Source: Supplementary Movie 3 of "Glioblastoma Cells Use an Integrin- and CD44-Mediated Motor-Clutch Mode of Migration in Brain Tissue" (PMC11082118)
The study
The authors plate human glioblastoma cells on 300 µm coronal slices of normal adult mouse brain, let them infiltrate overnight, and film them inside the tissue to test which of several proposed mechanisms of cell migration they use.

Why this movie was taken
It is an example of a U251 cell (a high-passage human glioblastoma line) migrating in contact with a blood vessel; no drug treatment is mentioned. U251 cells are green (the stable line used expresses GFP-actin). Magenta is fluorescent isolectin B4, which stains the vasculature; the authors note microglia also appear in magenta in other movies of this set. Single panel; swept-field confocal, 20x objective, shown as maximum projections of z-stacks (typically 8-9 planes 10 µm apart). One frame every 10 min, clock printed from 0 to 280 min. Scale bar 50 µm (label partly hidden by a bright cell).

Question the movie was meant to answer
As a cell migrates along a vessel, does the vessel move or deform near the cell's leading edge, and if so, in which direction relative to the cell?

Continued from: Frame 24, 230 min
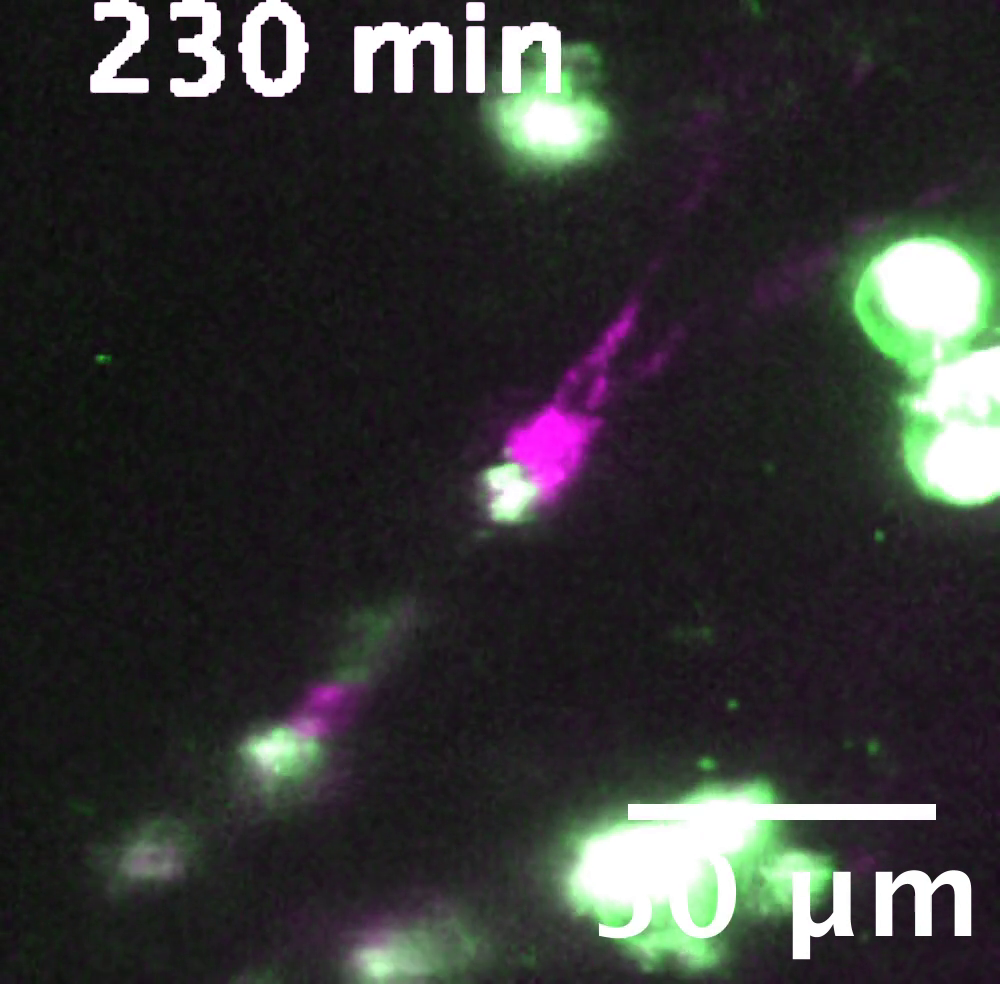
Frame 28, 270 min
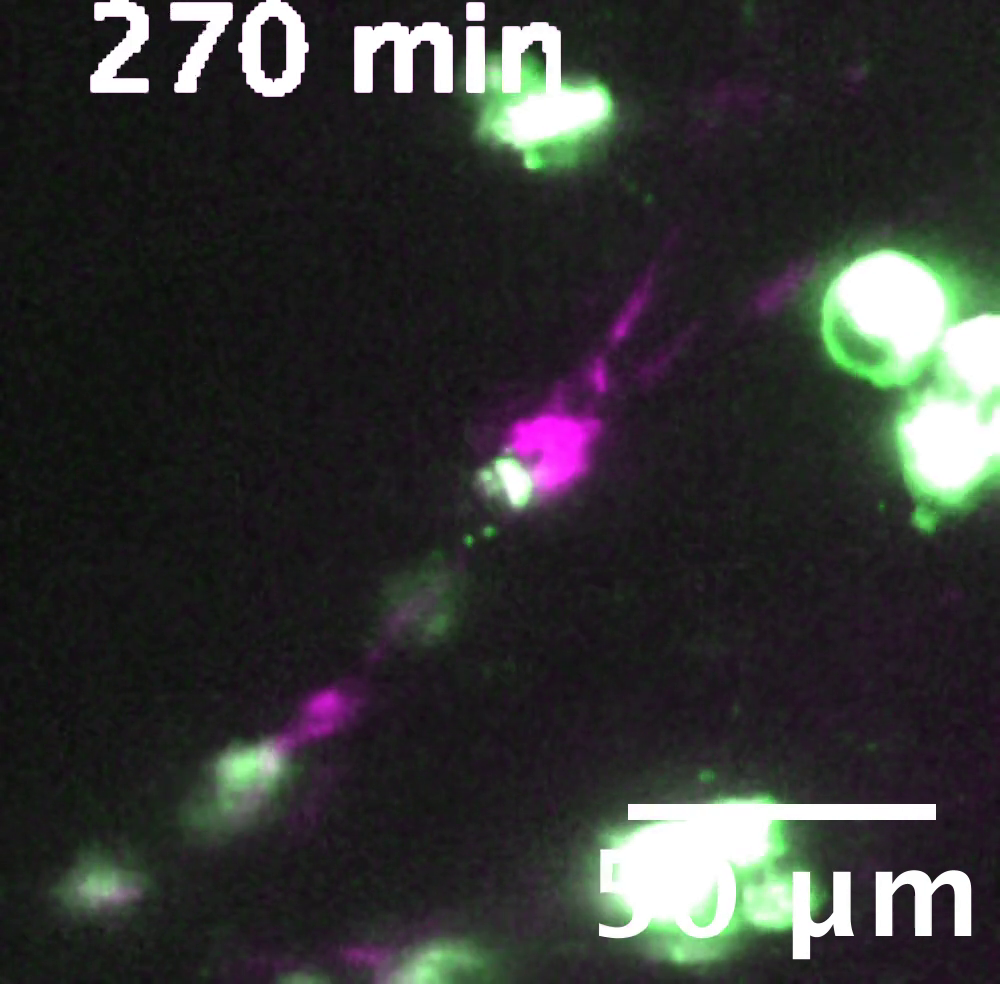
The leading U251 lobe remains stalled against the isolectin-positive swelling. Neither shifts beyond the tissue sway, about 2 µm here, so the contact shows no clear pull or push. The lobe begins to lose compactness from about 250 min, and by 270 min small GFP-actin puncta lie up to about 10 µm behind it, perhaps membrane left on the track, blebbing or early fragmentation. The swelling's near face becomes notched around it.

On the swelling's far side, the forked processes resolve into one thin, straight strand. Its visible end extends about 10 µm away from the tumour cell, mostly after 250 min. The retraction I described has therefore not simply continued. A microglia re-extending a process would fit, but so would a faint vessel segment tightening or entering focus.

Behind the lobe, a dim GFP-actin cell or fragment rounds up and advances about 8-10 µm along the same path, mostly after 250 min. The two rear pieces instead slip back 13-16 µm by 250-260 min, then recover about 5-6 µm together, suggesting shared tissue movement. Opposite net motions favour several units over one stretching cell. The small isolectin-positive segment between them tapers toward both neighbours, perhaps stretched by adhesions or newly exposed.

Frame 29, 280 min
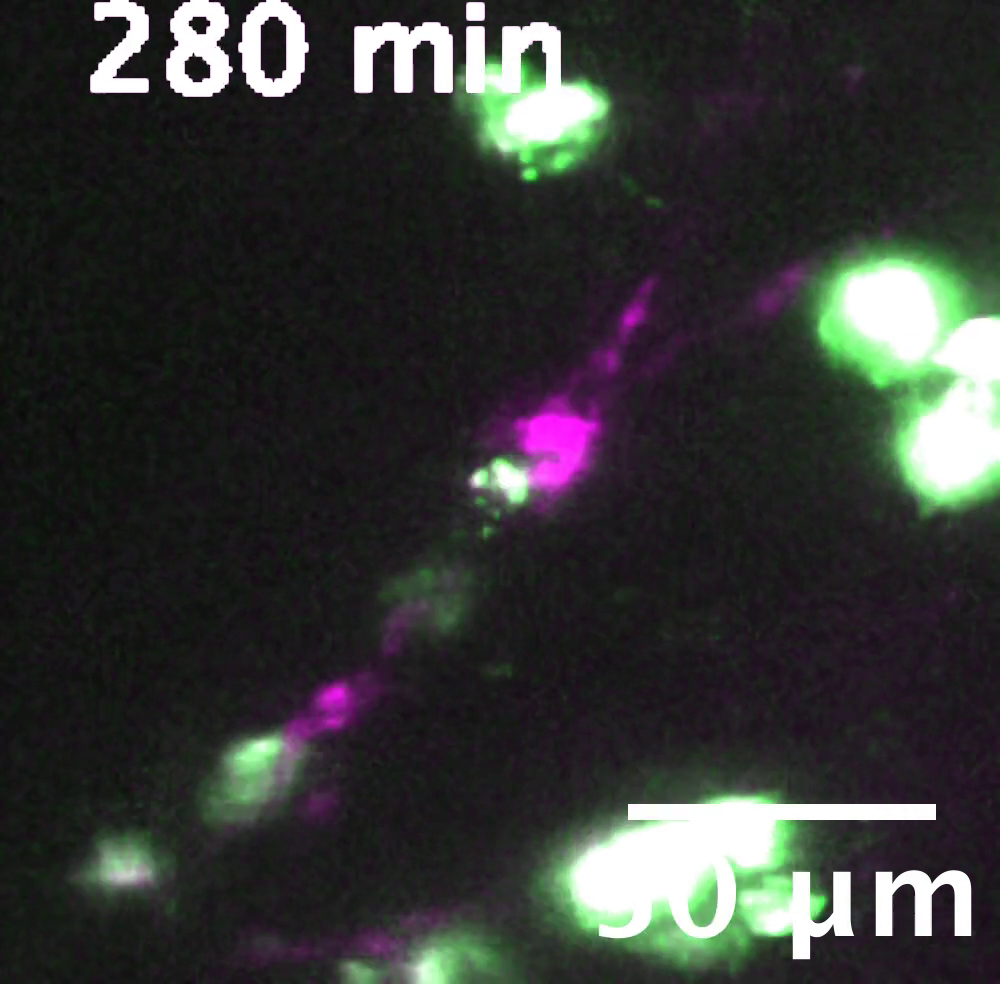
The leading U251 lobe stays against the isolectin-positive swelling and breaks up further. Its bright GFP-actin area shrinks and splits into grains with puncta trailing behind, which could be blebbing, fragmentation of a dying cell or fragment, or a focus change. The swelling shifts about 1 µm, so the contact still shows no pull or push.

The strand on the swelling's far side loses about 8 µm of visible length. The extension I described at 270 min was therefore not sustained; a microglial process or a vessel moving through focus could explain both changes.

Behind, the rear pieces and the isolectin-positive segment between them move forward again, about 2 µm for most and 4-5 µm for the rearmost, probably tissue sway with some motion of its own.

Overall, the swelling moved roughly 35-37 µm toward the tumour cells before the lobe settled against it, never clearly away. A neighbouring vessel moved in step with it for much of that time, while debris moved far less. That favours traction on the vessel network over a microglia crawling alone, but tissue deformation and a microglia on the vessel remain possible, so this movie alone does not prove that the tumour cell pulled.

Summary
U251 glioblastoma cells in the brain slice move along capillary-associated paths, where endothelium and matrix can offer both a guide and a grip. At 0 min isolectin B4 marks a faint oblique vessel with a bright swelling, and GFP-actin marks mostly compact tumour cells. By 40-70 min a tumour cell in line with the vessel's faint end polarises and sends out a thin process. The process reaches that end by 110 min while the swelling moves toward the tumour cells in two bursts, about 60-90 and 130-160 min. From 110 to 150 min a GFP-actin lobe elongates along the same path. By 190 min it has advanced, compacted and met the swelling. Protrusion followed by rear contraction would explain this advance. The lobe then stalls, sheds puncta by 270 min and is granular by 280 min. It and the GFP-actin pieces behind it end up well separated, so whether they were one cell is uncertain. The swelling compacts and its trailing strand shortens, which fits a microglia as well as a deforming vessel.

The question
Partly. The isolectin-positive structure moves toward the U251 cell, about 35-37 µm at its centre between 0 and 190 min, against about 6-10 µm for debris, and none is clearly away from the cell. The frames at 0, 70 and 190 min show this. A neighbouring vessel that slopes toward the swelling moves the same way, pausing and advancing at similar times, so the vessel network itself seems displaced. This fits traction and argues against a strong push. In earlier work U251 cells in brain slices mostly pulled vessels toward themselves, six of eight cells at about 4 nm/s, and two pushed (PMC6818150); the average here, about 3 nm/s, is similar. After contact, the frames at 190, 230 and 280 min show little further pull or push. The movie does not establish that the cell pulled: the vessel's faint lower end hardly moves at first, the swelling may be a microglia, the slice may deform regionally, and much of the motion comes while only the faint leading process, not the lobe, is near the vessel.

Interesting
First, the lobe becomes granular beside the swelling, whose near flank is notched around it from about 250 min. A microglia or macrophage could be engulfing tumour material, though blebbing, death or focus change could look similar. Low confidence. CX3CR1-reporter mice, lysosome and death dyes, and finer z-sections would test it.

Second, the swelling becomes brighter and more compact by 190 min, and an isolectin-positive patch among the rear tumour cells, faint from about 20 min, brightens severalfold after 140 min. Part of the swelling's brightening comes with a focus change at 70 min. Both could be responding microglia, bunched endothelium or material entering focus. Moderate confidence in the change, low in its cause. Microglial and endothelial markers in the same slice, with a depletion control, would separate these.

Third, the neighbouring vessel shifts more than 20 µm toward the lower tumour cells, partly in step with the swelling, while tissue near the upper end of the vessel moves only about 11-12 µm. Tumour traction may spread through connected vessels and matrix, or the slice may deform. Moderate confidence in the shared movement, low in its source. Embedded beads would map strain; severing the leading process with a laser or inhibiting myosin II should release it if the cell pulls.

